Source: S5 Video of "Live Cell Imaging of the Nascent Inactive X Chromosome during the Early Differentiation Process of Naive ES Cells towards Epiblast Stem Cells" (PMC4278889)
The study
The authors switch female (XX) mouse ES cells from 2i plus LIF to FGF4 plus Activin A medium, driving them towards epiblast-like cells, and use this to study the start of X chromosome inactivation in living cells.

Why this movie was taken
It follows individual nuclei over time. The cells are line Z8.1, transgenic HP3-10 ES cells expressing the PRC2 component Ezh2 fused to the fluorescent protein Venus, mixed 1 to 3 with non-fluorescent parental cells. Venus (shown in grey) labels the nucleoplasm; local bright nuclear foci mark Ezh2-Venus accumulation on a nascent inactive X chromosome, as checked by Xist RNA-FISH. Single panel, wide-field, 40x; the matching stills are maximum projections of Z-stacks (10 planes, 1.2 µm steps). Acquisition was every 12 min; the matching figure sequence starts 42 h 35 min after the medium switch, but whether the movie starts exactly there is unsure. No clock or scale bar is visible in the first and last frames.

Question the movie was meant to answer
How do the number, position and brightness of Ezh2-Venus foci in a tracked cell and any descendants behave over time?

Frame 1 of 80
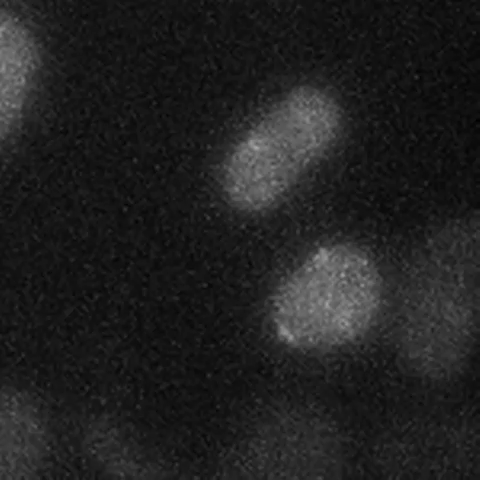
These female ES cells are leaving naive pluripotency, in which both X chromosomes are active, and are choosing one to silence. As differentiation begins, Xist RNA is normally upregulated and coats the X it is transcribed from. Known work shows that this coat leads to recruitment of PRC2, whose catalytic subunit Ezh2 deposits H3K27me3 and helps lock in silencing. Ezh2-Venus therefore has two pools: a nucleoplasmic one filling the interphase nucleus, and a local one concentrated on an Xist-coated X. The movie asks whether these foci are stable, how many a cell carries, and what its descendants inherit.

At the start, the two sharpest nuclei are both in interphase, with Venus spread through the nucleoplasm. The rounder nucleus carries two small Ezh2-Venus concentrations at its periphery, well apart from each other. If both are real foci, both X chromosomes may be recruiting PRC2, a state that would have to resolve to one for the cell to keep an active X; a tetraploid cell or chance noise could also explain it. The elongated nucleus has one concentration near an edge, about as strong above its nucleoplasm as either of the other two, so it is a candidate single inactive X that one time point cannot confirm. Dimmer neighbours are probably out of focus or low expressers, and non-fluorescent parental cells probably occupy some of the dark space.

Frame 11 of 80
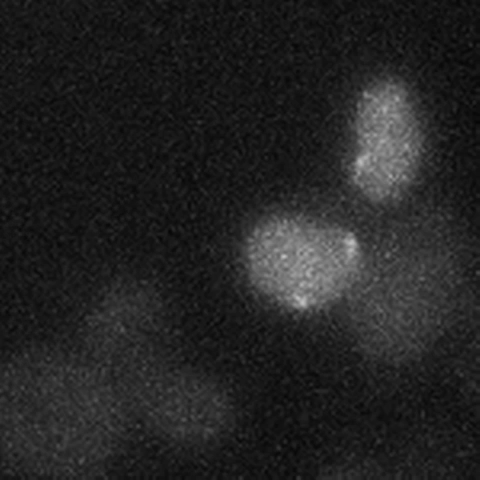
The rounder nucleus keeps two Ezh2-Venus foci while it turns, so they now look like stable chromatin domains; persistence makes the chance noise I raised earlier unlikely. Both foci move the same way around the nuclear edge, through nearly half a turn, with roughly constant spacing. That fits the whole nucleus rotating with two Xist-coated X territories held near the lamina, rather than foci dissolving and reforming. Both are at least as distinct as before, so neither X is visibly losing PRC2, though biallelic inactivation and tetraploidy remain unseparated.

The elongated nucleus pinches into two lobes while pressed against its neighbour, then rounds up as a single compact nucleus a little further around the neighbour's edge. This is probably a migrating cell squeezing past, its nucleus deforming and recovering; overlapping nuclei could also explain it. I see no mitotic chromatin or daughter pair. Its single edge concentration also persists and is at least as distinct as before, so this cell probably holds PRC2 on one X.

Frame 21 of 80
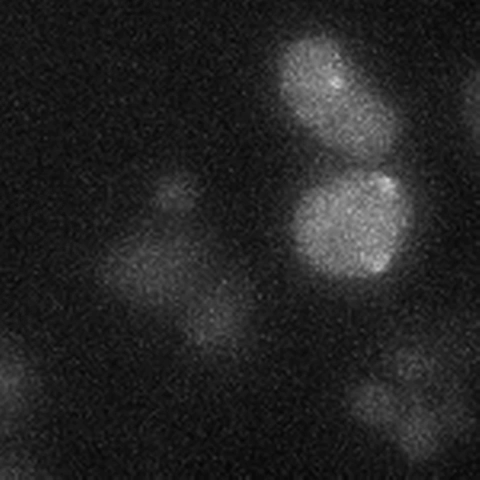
The two cells now show different X states side by side: the rounder nucleus still carries two Ezh2-Venus foci, while the elongated one carries a single focus, the pattern expected if only one X recruits PRC2. Over about two hours (at 12 min per frame), the rounder nucleus rocks back and forth rather than turning steadily. Its two foci swing together along the edge and keep their spacing, which again suggests two territories anchored near the lamina. Neither is being lost, so the two-focus state shows no sign of resolving yet.

The elongated nucleus narrows, bends and then broadens against its neighbour, showing how deformable it is and supporting my squeezing interpretation over overlap. Its focus fades into the nucleoplasm while the nucleus is narrow, then reappears compact and bright. This is probably one domain moving through focus, though transient PRC2 loss cannot be excluded. Neither nucleus divides, so inheritance remains untested.

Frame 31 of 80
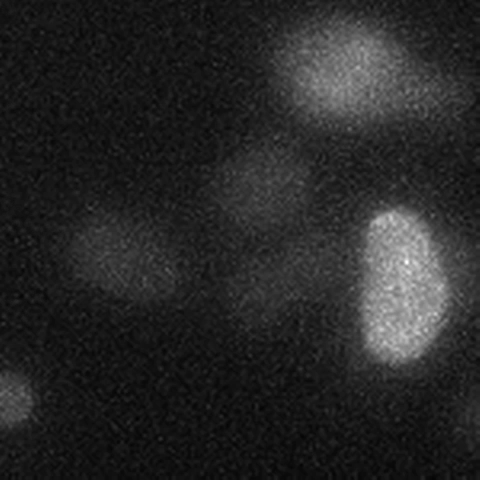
The rounder nucleus keeps its two Ezh2-Venus foci through most of this interval, but by the end neither stands out clearly. The pair first swings from one side of the nucleus to the other within about 24 min, then shifts further around the edge. The nucleus later stretches, leaving one focus distinct at its tip and the other faint along the opposite flank. Their spacing therefore changes with nuclear shape, and my rigid-rotation picture needs loosening: the domains probably stay near the lamina while the nucleus deforms around them.

Meanwhile this nucleus is growing. Since the start its projected area has increased by about 30% and its total Ezh2-Venus has roughly doubled, as expected of a cell passing through S phase and G2. At the end it is elongated and sharp-edged, with only a weak patch at its tip and a tiny central speck too small to call a focus. PRC2 may be leaving the X chromosomes, or the domains may lie outside the focal plane or be hidden by the brighter nucleoplasm.

The neighbour has grown as well. It separates and keeps a faint single focus until its last two time points, when the focus disappears and then the nuclear border turns broad and soft. It may be leaving the focal plane or entering mitosis.

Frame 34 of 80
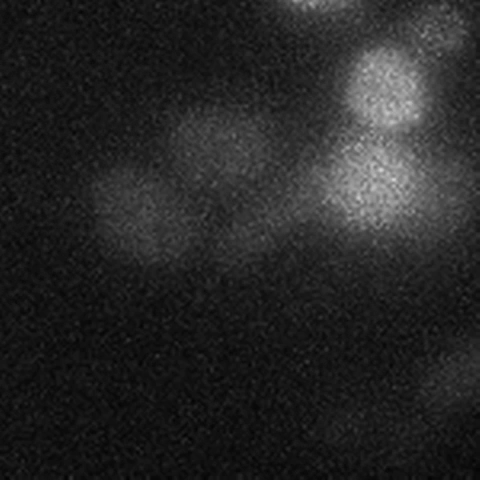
Both bright cells now appear to be in mitosis, one slightly ahead of the other. The neighbour that had carried a single focus is first a rounded, soft-edged body. One 12-min step later it has gone, and two compact signals lie on opposite sides of where it had been, about one nuclear diameter apart. One is cut off by the edge of the view; the other is small and bright, then enlarges, as a daughter would while its envelope reforms and it reimports Ezh2-Venus. The loss of the parent makes division likelier than an unrelated nucleus coming into focus, although I see no chromosomes.

The nucleus that had carried two foci follows. It rounds up within one 12-min step, and its sharp border becomes a broad, diffuse edge while its total Venus signal hardly changes. This fits mitotic entry, when envelope breakdown lets Venus spill into the cytoplasm. A dividing cell in a companion movie of this study passes through the same soft-edged stage just before its daughters appear. A nucleus rounding and leaving focus would look much the same. By the end it touches the neighbour's presumed daughter.

Neither cell has a convincing focus. In mouse pre-B cells, Xist RNA leaves the X by anaphase, and PRC2 stays on mitotic chromosomes without being enriched on the inactive X (PMC12431858), so losing the foci would be expected. What any daughters inherit remains open.

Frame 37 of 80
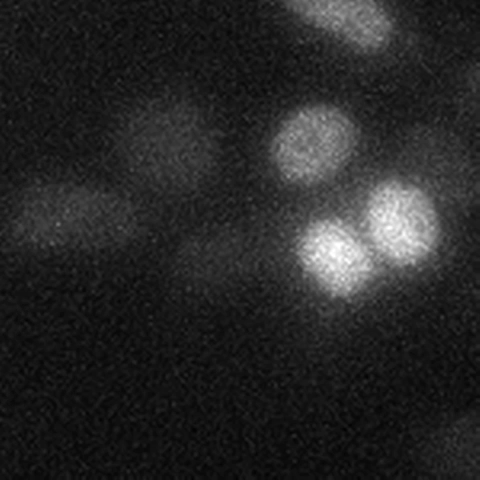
The cell that had carried two Ezh2-Venus foci has probably just divided. Over about 24 min its rounded, diffuse Venus signal becomes brighter and more compact, with haze toward its neighbour. One 12-min step later, two small, sharp-edged nuclei of nearly equal brightness lie side by side there, each with a little over half of the parent's total signal, blur included. That match suggests sisters that have rebuilt their envelopes and reimported Ezh2-Venus. I still see no metaphase plate or separating chromosomes, so two nuclei stacked in depth and then sliding apart remain possible; the haze could have been the second one.

The small round nucleus next to them belongs to the other division. It stays dimmer than the new pair, but on its far side an elongated nucleus of almost the same brightness comes into view, as expected if these two are the daughters of the single-focus neighbour.

None of the four presumed daughters shows a convincing focus, only fine nucleoplasmic texture. If they are newborn, PRC2 may not yet have re-concentrated on an Xist-coated X: in other cells Xist RNA leaves the X during mitosis and coats it again early in G1 (PMC12431858). Inherited focus number therefore cannot yet be read.

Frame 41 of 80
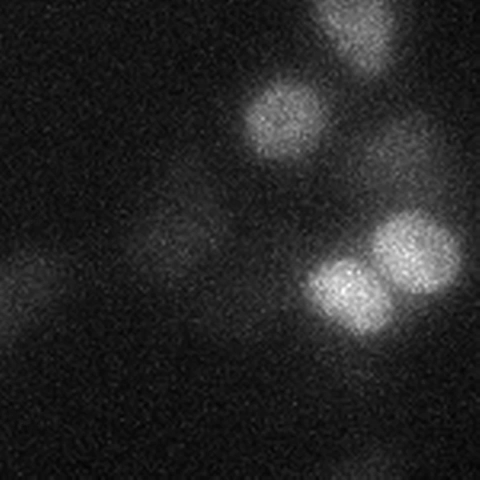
The two presumed sister nuclei are behaving like newborn G1 nuclei. Over about 48 min they stay side by side and move together, while the one farther from the dark, cell-free area grows broader and rounder and its Ezh2-Venus signal dims slightly. Nuclear expansion as chromatin decondenses and import continues could dilute the nucleoplasmic pool in this way, though bleaching or a small focus change could contribute. Their lasting pairing and matched brightness strengthen the case for a division over two stacked nuclei sliding apart.

Neither sister rebuilds a convincing Ezh2-Venus focus; the brighter grains shift at every time point, as noise would. Any return of PRC2 to an Xist-coated X is therefore not immediate here. It may be waiting for Xist to spread again after mitosis, or weak domains may be hidden by the bright nucleoplasm or lie out of focus.

The dimmer round nucleus moves away from the pair but stays beside the elongated nucleus of matching brightness, which supports these two being the other cell's daughters. The round one shows no stable focus either.

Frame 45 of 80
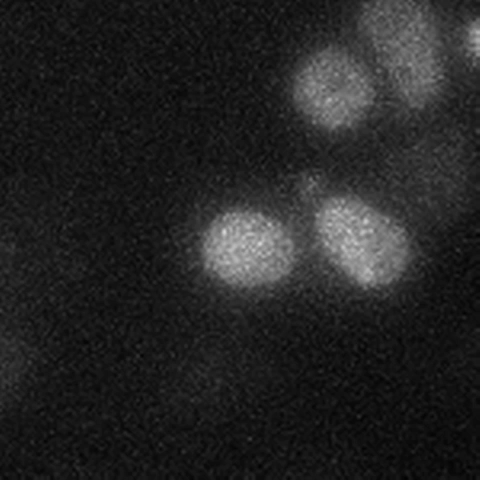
The two presumed sisters are moving apart and continuing their early G1 expansion, without yet concentrating PRC2 clearly. A gap opens between them within about 24 min and persists. The sister nearer the cell-free area, previously the smaller and brighter, broadens, and Ezh2-Venus dims by nearly a fifth in both. The round nucleus from the other division, somewhat older, hardly dims, which favours dilution of the nucleoplasmic pool in growing nuclei over bleaching, though focus could still contribute.

In the last two time points, the sister farther from the cell-free area carries a slightly brighter patch at one end. It is no stronger than the chance grains in the round nucleus, so it cannot yet be counted as PRC2 returning to an X. The other sister shows only grain. At roughly 1.5 h after the presumed division, both daughters of the two-focus cell therefore still lack a detectable focus, and inheritance is not settled.

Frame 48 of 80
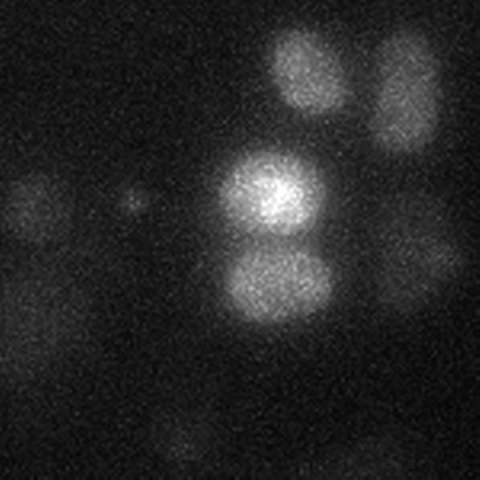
The presumed sisters come back into contact and swing around each other, so their separation was only temporary; both cells remain motile in G1. The sister with the end patch shows it again in the first two 12-min steps, at about the same end of the nucleus while the nucleus turns. Its recurrence there makes an Ezh2-Venus focus possible, but it is still hardly stronger than nucleoplasmic grain, so the return of PRC2 to an Xist-coated X remains tentative.

At the last step, a broad, intense patch suddenly covers about half of this nucleus, hiding any focus. Ezh2-Venus spreading over an X would probably not add this much signal within 12 min while the sister only dims slightly. More likely, a bright fragment of a dying cell lies over the nucleus, since small, bright bodies drift through nearby, though a rearranged nuclear pool cannot be excluded. The other sister still shows no stable focus.

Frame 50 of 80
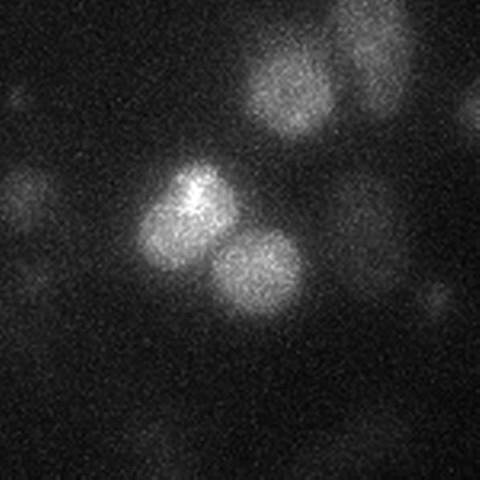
A compact body, probably a fragment of a dying cell, appears to be sliding across the sister nucleus. Over 24 min the bright patch moves toward one end while keeping about the same size and brightness, and the combined outline changes from nearly round to broad and angular, then to two lobes with a shallow indentation between them. By the end the patch fills the smaller lobe, as expected of a separate bright object passing over the edge of the nucleus. A small condensed nucleus of a neighbouring cell would look similar, and a nucleus folding on itself remains possible.

The patch is much larger than the mother's foci and travels relative to the nucleus, so I would not read it as PRC2 spreading along an X, although a real focus could be hidden beneath it. The other sister swings around its partner and becomes rounder, with only fine grain and no stable focus. Inheritance therefore remains unresolved.

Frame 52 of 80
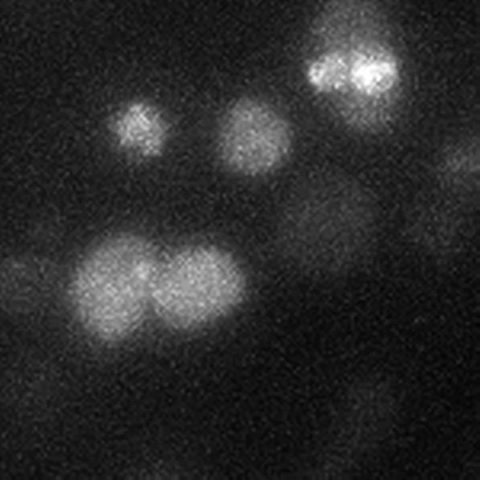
The bright patch was a separate body lying over the sister nucleus. Within 12 min it slides off as a compact, irregular body about half a nucleus wide, and by the end it is well clear. A dying-cell fragment fits best, though a small condensed nucleus would look similar. Two similar bodies appear beside and over a dim neighbour; they could be more debris or newborn daughters, but no division is visible.

Once uncovered, the sister is still two-lobed, then rounds into a single oval, so its nucleus was itself bent and recovered. It shows one small Ezh2-Venus concentration near the edge facing its partner in both new time points. At first it is about as strong as the mother's foci and well above nucleoplasmic grain, so about 3 h after the presumed division this is the first convincing sign of PRC2 on an Xist-coated X in a daughter. Blurred overlap at the contact could add signal there. The partner still shows only grain, so the sisters may differ.

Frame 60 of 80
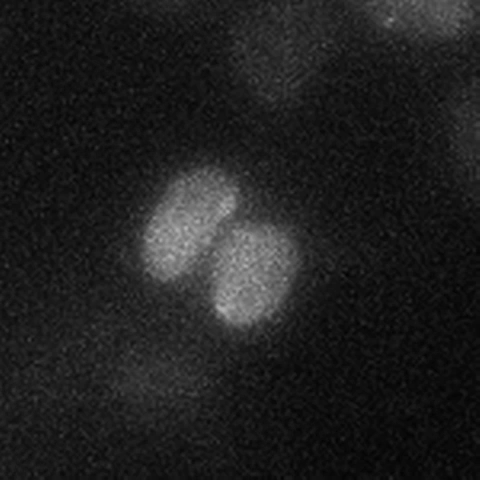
One sister is now stably holding PRC2 on what is probably a single Xist-coated X. Its Ezh2-Venus focus recurs along the same flank for about 96 min as the nucleus lengthens and turns, fading and sharpening between time points. When the sisters briefly part, the focus stays on this nucleus's edge, which rules out the blurred overlap I raised as its sole source. By the end it is a weaker edge streak, probably because the domain tilts or shifts in depth.

The partner, until now only grainy, shows a slight concentration at the end of its nucleus away from the first sister's focus in the last few time points. This may be delayed PRC2 return, more than 4 h after the presumed division, but it is marginal. Neither sister clearly shows the mother's two foci, so one X may have lost PRC2 or a second domain may be hidden.

The compact bright bodies shift among neighbours without visibly expanding into nuclei, favouring debris over newborn daughters.

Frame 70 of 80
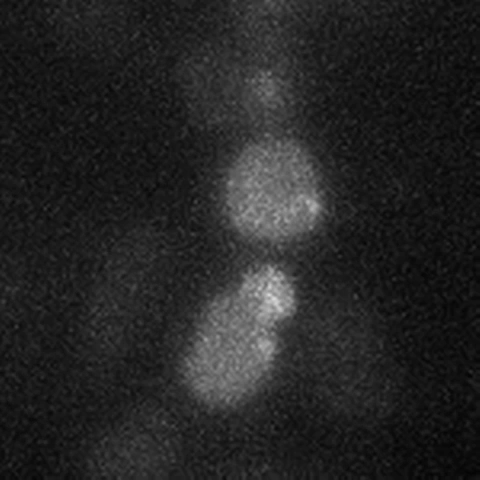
Both presumed sisters now appear to keep one Ezh2-Venus focus each, the pattern expected when PRC2 is held on a single Xist-coated X. In the partner, the end concentration I called marginal becomes distinct about 5 h after the presumed division and recurs at the same nuclear end for about 84 min while the nucleus lengthens and turns, so it is probably a real focus. The first sister's focus also stays near one end, sharpening and fading, as the pair parts and presses together again.

At the end, more than 6 h after the presumed division, the rounder nucleus has a distinct edge focus and the elongated one a small flank concentration. By continuity of position and focus, the rounder one is probably the partner, although they move fast when pressed together. Compared with the mother's two foci, this suggests biallelic PRC2 recruitment gave way to one X per daughter; a weak or out-of-plane second domain remains possible.

The large bright patch on one sister is overlying debris again: at the next time point a compact body lies free of both nuclei, before it touches the end of the elongated one.

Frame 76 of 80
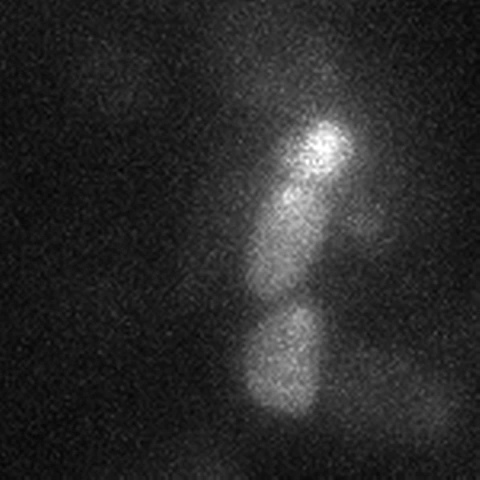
Each presumed sister continues to hold Ezh2-Venus at what is probably one Xist-coated X. In the rounder nucleus, the single focus travels about a quarter turn around the edge within 24 min, then stays near the same end for the next two time points, as expected for a peripheral domain carried by a turning nucleus. Its partner's flank focus is clearest when that nucleus briefly becomes angular, then becomes more diffuse as it lengthens.

The sisters press together and overlap, then line up end to end. The upper nucleus, now narrow, has a focus near its outer end, while the lower has only a slight concentration near the contact. Their identities are uncertain after the overlap, but no stable second focus appears in either, which supports one PRC2-rich X per daughter.

The compact body detaches, drifts past the other sister and stays a separate object, as debris would. The much brighter body now touching the upper nucleus is probably another dying-cell fragment, not PRC2 accumulation; its glare could hide a weak domain.

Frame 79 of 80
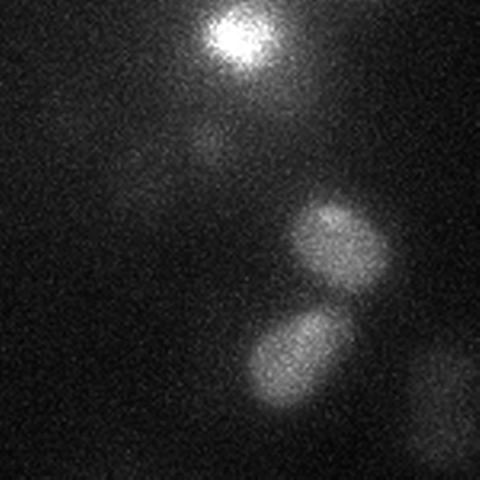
Each presumed sister still holds one Ezh2-Venus domain about 8 h after the apparent division, which favours lasting PRC2 recruitment to one Xist-coated X per cell. The upper sister's narrow nucleus recovers an oval shape within 12 min as the very bright body detaches, then tilts. Its small focus stays near the outer end throughout. Because it persists once the body is well clear, glare did not create it, and no second domain is uncovered.

The lower sister's concentration near its partner is clearer in the next two time points, strengthening the weak candidate from my last note, then fades into a broad patch as the nucleus tilts. A shift in depth is likelier than PRC2 loss, but this focus remains the less certain one.

The detached body rounds up and brightens as it moves off. A dying cell still fits best; a rounded mitotic cell is possible, but I see no chromosomes or daughters.

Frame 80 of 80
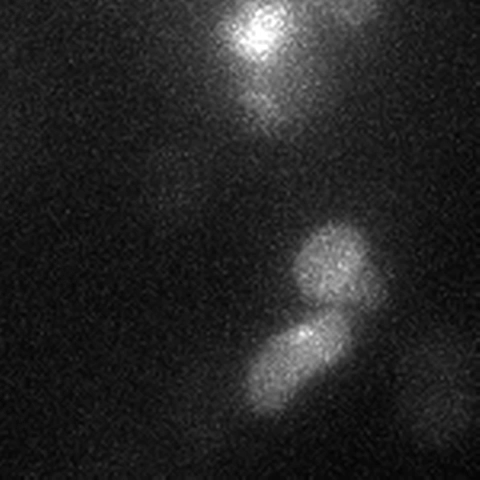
The lower sister still holds PRC2 on what is probably one Xist-coated X. Within the last 12 min its broad patch sharpens into a compact Ezh2-Venus focus on the flank nearer its partner, as the nucleus lengthens and narrows. This supports the shift in depth I favoured over PRC2 loss and makes this focus more secure.

The upper sister changes the other way. Its nucleus becomes a round body with a dimmer lobe beside the contact, probably because it bends or tilts in depth, though another nucleus beneath could look similar. Its outer-end focus is no longer distinct, most likely moved out of focus, but one time point cannot exclude PRC2 loss.

The movie thus ends about 8.5 h after the presumed division with no stable second focus in either sister. That fits the mother's two-focus state resolving to one X per daughter, but the unseen mitosis, possible hidden domains and uncertain sister identities leave this unproven.

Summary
In differentiating female ES cells, Xist RNA is known to coat the X that transcribes it, and PRC2 then accumulates there. A bright Ezh2-Venus focus reports that accumulation above the nucleoplasmic pool. From 0 to about 5.8 h, one interphase nucleus carried two foci near its edge, which moved as the nucleus turned and deformed, while a neighbour carried one. Both nuclei grew; the two-focus nucleus roughly doubled its total Ezh2-Venus, as a cell in S phase and G2 would. By 6 h no focus was distinct in either. The neighbour became soft-edged and by 6.4 h was replaced by two small nuclei; the two-focus cell rounded at 6.2 h, and by 7.2 h two matched small nuclei lay in its place. Both cells probably divided, although no mitotic chromosomes were seen. The two-focus cell's daughters expanded and dimmed, as early G1 nuclei would, with no focus above grain at first. One showed a clear focus from 10 h; its partner had a marginal one from about 11.4 h that was clear by 12.2 h. Each then intermittently showed a single focus until 15.8 h, when it was clear in only one. PRC2 recruitment therefore probably went from two X chromosomes to one per daughter, with a gap around division.

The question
The movie answers this partly. The tracked cell kept two peripheral foci for over 5 h (frames 1 to about 29), then lost visible foci before or during presumed division (31 to 37). The daughters regained foci at different times: one at frame 51, after a weak patch at frames 45 to 47 that was hardly above noise, the other marginally at 57 to 60 and clearly at 62. Frames 69 and 72 show one clear focus in each, and frame 80 only one. Foci shifted with nuclear turning and fluctuated in brightness, with no steady rise. Number is the best supported result; brightness is the weakest, because depth and overlying bright bodies interfere. Chromosomes were never seen, sister identities became uncertain after frame 75, and weak second foci could be hidden. The single-focus neighbour's daughters showed no stable focus before they could no longer be followed.

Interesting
First, two foci in the mother but one per daughter suggests that biallelic PRC2 recruitment can be corrected, perhaps with division as a reset. Transient biallelic Xist giving way to one allele is known in differentiating mouse ES cells (PMC8206119). Division may not be required: in a companion movie of this study, a two-focus cell appears to lose one focus hours before dividing, and each daughter then shows one. Confidence is moderate to low; tetraploidy or hidden foci could mislead. Tagging each X differently and imaging with a chromosome marker would show whether both sisters keep the same X and whether ploidy is normal.

Second, PRC2 seems to return late and unevenly: about 3 h after presumed division in one sister, though debris hid it just before, and 4 to 5 h in the other. In the companion movie both daughters show a focus within about 1.6 h. Xist leaves the X at anaphase in other cells and recoats it early in G1 (PMC12431858), so the sisters may differ in Xist dose or respreading. Confidence is low to moderate, since early weak foci could be missed. Live Xist tagging with Ezh2 in confocal stacks would time each step.

Third, foci stay near the nuclear edge while nuclei turn and bend, suggesting lamina tethering. I am fairly sure of the edge position, but not of tethering. Three-dimensional tracking with labelled lamin, then depleting lamin B receptor, would test it.

